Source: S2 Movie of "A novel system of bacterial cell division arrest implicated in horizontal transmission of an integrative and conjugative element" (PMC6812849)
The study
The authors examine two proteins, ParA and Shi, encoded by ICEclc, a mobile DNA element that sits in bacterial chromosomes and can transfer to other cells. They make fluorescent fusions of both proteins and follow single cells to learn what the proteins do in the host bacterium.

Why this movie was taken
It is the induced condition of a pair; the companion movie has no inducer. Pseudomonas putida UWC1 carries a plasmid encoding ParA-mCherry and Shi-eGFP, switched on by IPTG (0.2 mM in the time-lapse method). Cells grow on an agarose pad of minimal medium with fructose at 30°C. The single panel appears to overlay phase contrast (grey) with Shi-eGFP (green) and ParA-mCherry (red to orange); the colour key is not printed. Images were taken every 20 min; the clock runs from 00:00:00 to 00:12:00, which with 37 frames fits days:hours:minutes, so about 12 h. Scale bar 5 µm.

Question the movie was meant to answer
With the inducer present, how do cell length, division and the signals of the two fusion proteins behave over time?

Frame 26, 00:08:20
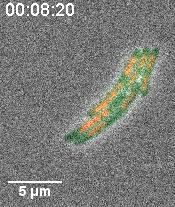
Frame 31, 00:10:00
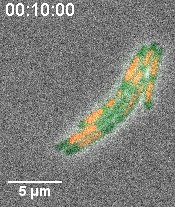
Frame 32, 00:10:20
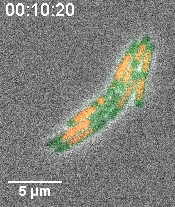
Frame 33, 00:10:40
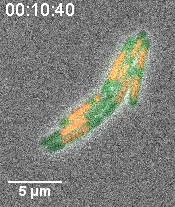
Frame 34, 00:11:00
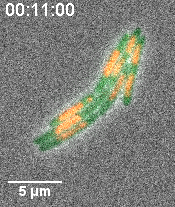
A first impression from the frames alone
One ParA-mCherry zone breaks up and re-joins repeatedly before clearing from one end. The frames show an almost continuous zone at 7:20, beads at 7:40, separated patches at 8:00, a nearly continuous zone at 8:20, three patches at 8:40, a long zone plus a spot at 9:00, and patches again from 9:20. One patch then condenses to a compact spot (10:20) that fades and is gone by 11:20. Chromosomes that have separated normally stay apart, so repeated joining fits ParA changing its binding pattern better than ParA passively painting DNA. ParA-family ATPases are known to form patches that relocate or oscillate over nucleoids. A 20 min interval would badly undersample such motion. Whether this is real cycling is inference; noise and focus could exaggerate single frames.

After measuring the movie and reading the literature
DNA-binding protein zone splits, rejoins, then vanishes
In one elongated bacterium, a zone of a DNA-binding protein split, rejoined and split again while a division wall closed inside it, and the patches left on either side of the wall then disappeared; whether DNA did the same was not tested.

There is no DNA channel in this movie, so the cause cannot be settled. The first reader saw a ParA-mCherry zone break and re-join before clearing, and read it as ParA changing its binding. The event is real; 'repeatedly' is two rejoinings, one clear and one weaker, in 1 of 2 cells profiled.

Subtracting blue from red removes the phase image. The valley in the lower ParA zone went 44, 84, 24, 100, 50, 22 from frame 25 to 30, and a wider-band recheck gave 43, 78, 20, 91, 49, 23 with standard errors of 3-10. Shi-eGFP stays continuous there, a neighbour is unsplit in the same frame, and blur cannot turn the split frame into the joined one without filling an adjacent gap that stayed empty. No z-stack exists, so a local tilt is unlikely but not excluded.

A Shi dip marks a division wall at frame 27 (8:40), inside the zone that was continuous at frame 23. A ParA patch lies on each side. The upper one is gone by frame 33, the lower by frame 35. This is one division: of 3 clear walls, the other two lie in ParA-poor gaps.

The paper shows ParA-mCherry on Hoechst-stained DNA at 4 h, uses it to time nucleoid separation, and shows a compact Hoechst nucleoid with empty ends at 16 h. A poorly segregated nucleoid, parting and re-merging with ParA following, is therefore my best account, at about even odds. The premise that separated chromosomes stay apart fails: transient re-merging with ParA following was filmed in E. coli. Walls closing over DNA and division-linked DNA loss are also known there.

Evidence against my reading: the neighbour's ParA beads fused with no wall seen; most walls here avoid ParA; loss starts over an hour after the wall, slower than average FtsK clearing; and the last drop (558 to 5 in one frame) could be ParA letting go. ParA redistribution thus stays a serious rival. Against it, related ParF needs its partner and plasmid to make moving patches, and this plasmid lacks the element's parB; Shi might substitute. Sustained cycling is not shown.

The uninduced movie has no ParA signal, so repetition is untestable. Figures 3, 4, 6, S3 and S4 plot only length, growth and mean fluorescence; the event is not described. The practical point is modest: in a cell like this, first visible separation of ParA is an ambiguous clock for chromosome separation. A live DNA marker at short intervals would decide.

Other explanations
1) ParA redistributing on DNA that does not split (first reader), about 30 percent. Seen for it: septum-independent beading in the neighbour; abrupt final loss. Published for it: ParA-family patches relocate; Walker A mutants of this ParA leave DNA and form foci. Against: ParF without its partner coats DNA evenly and this plasmid lacks ICE parB, though Shi or a host ParB could substitute. Sustained cycling is not shown: two rejoinings, then one-way loss. Not excluded.
2) Local tilt, projection or display clipping exaggerating the rejoining, about 12 percent; a whole-frame focus change is excluded, a z-stack does not exist. Against: continuous Shi, unchanged upper gap, blur test.
3) ParA-mCherry aggregate as the final compact spot, about 6 percent. Against: it comes from an extended zone and dissolves.
4) Ordinary segregation of finished chromosomes, about 2 percent; does not explain disappearance.

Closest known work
NEAREST: PMC11067062 (opened, passages): in E. coli, separated nucleoid lobes transiently re-merge, F-plasmid ParA spreads over the merged mass, then both separate again; 1-min frames with an HU marker. Same split-rejoin. Left as new: the same ParA pattern for ICEclc ParA with Shi in P. putida, and septum-side patch loss, in one lineage without a DNA marker.
PMC5345879 (opened, passages): septa close over nucleoids in E. coli division-site mutants and FtsK clears trapped DNA, on average faster than the loss here.
PMC5638614 (opened, passages): septum-linked terminus breakage and DNA loss in E. coli recB and dimer-resolution mutants; followed by a DNA focus, not ParA.
PMC5389482 (opened, passages): ParF patches oscillate with plasmid and ParG, coat DNA evenly without.
PMC6812849 (opened): source paper. PMC6561031, PMC9286271 (not opened, search listing only): ICEclc single-cell work.

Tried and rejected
Whole-frame focus, exposure flicker and blur as the cause (rejected). Patch taken up by an advancing main-zone edge (edge does not advance; redistribution without edge movement is untestable because red saturates). Colony-wide component counts (threshold-dependent, touching cells merge) and edge-width sharpness (unstable) were not used. Earlier wording that the loss was 'septum-linked on both sides' and lasted 'over two hours' was narrowed: losses take about 40 and 80 min, and 2 of 3 septa do not strand ParA.

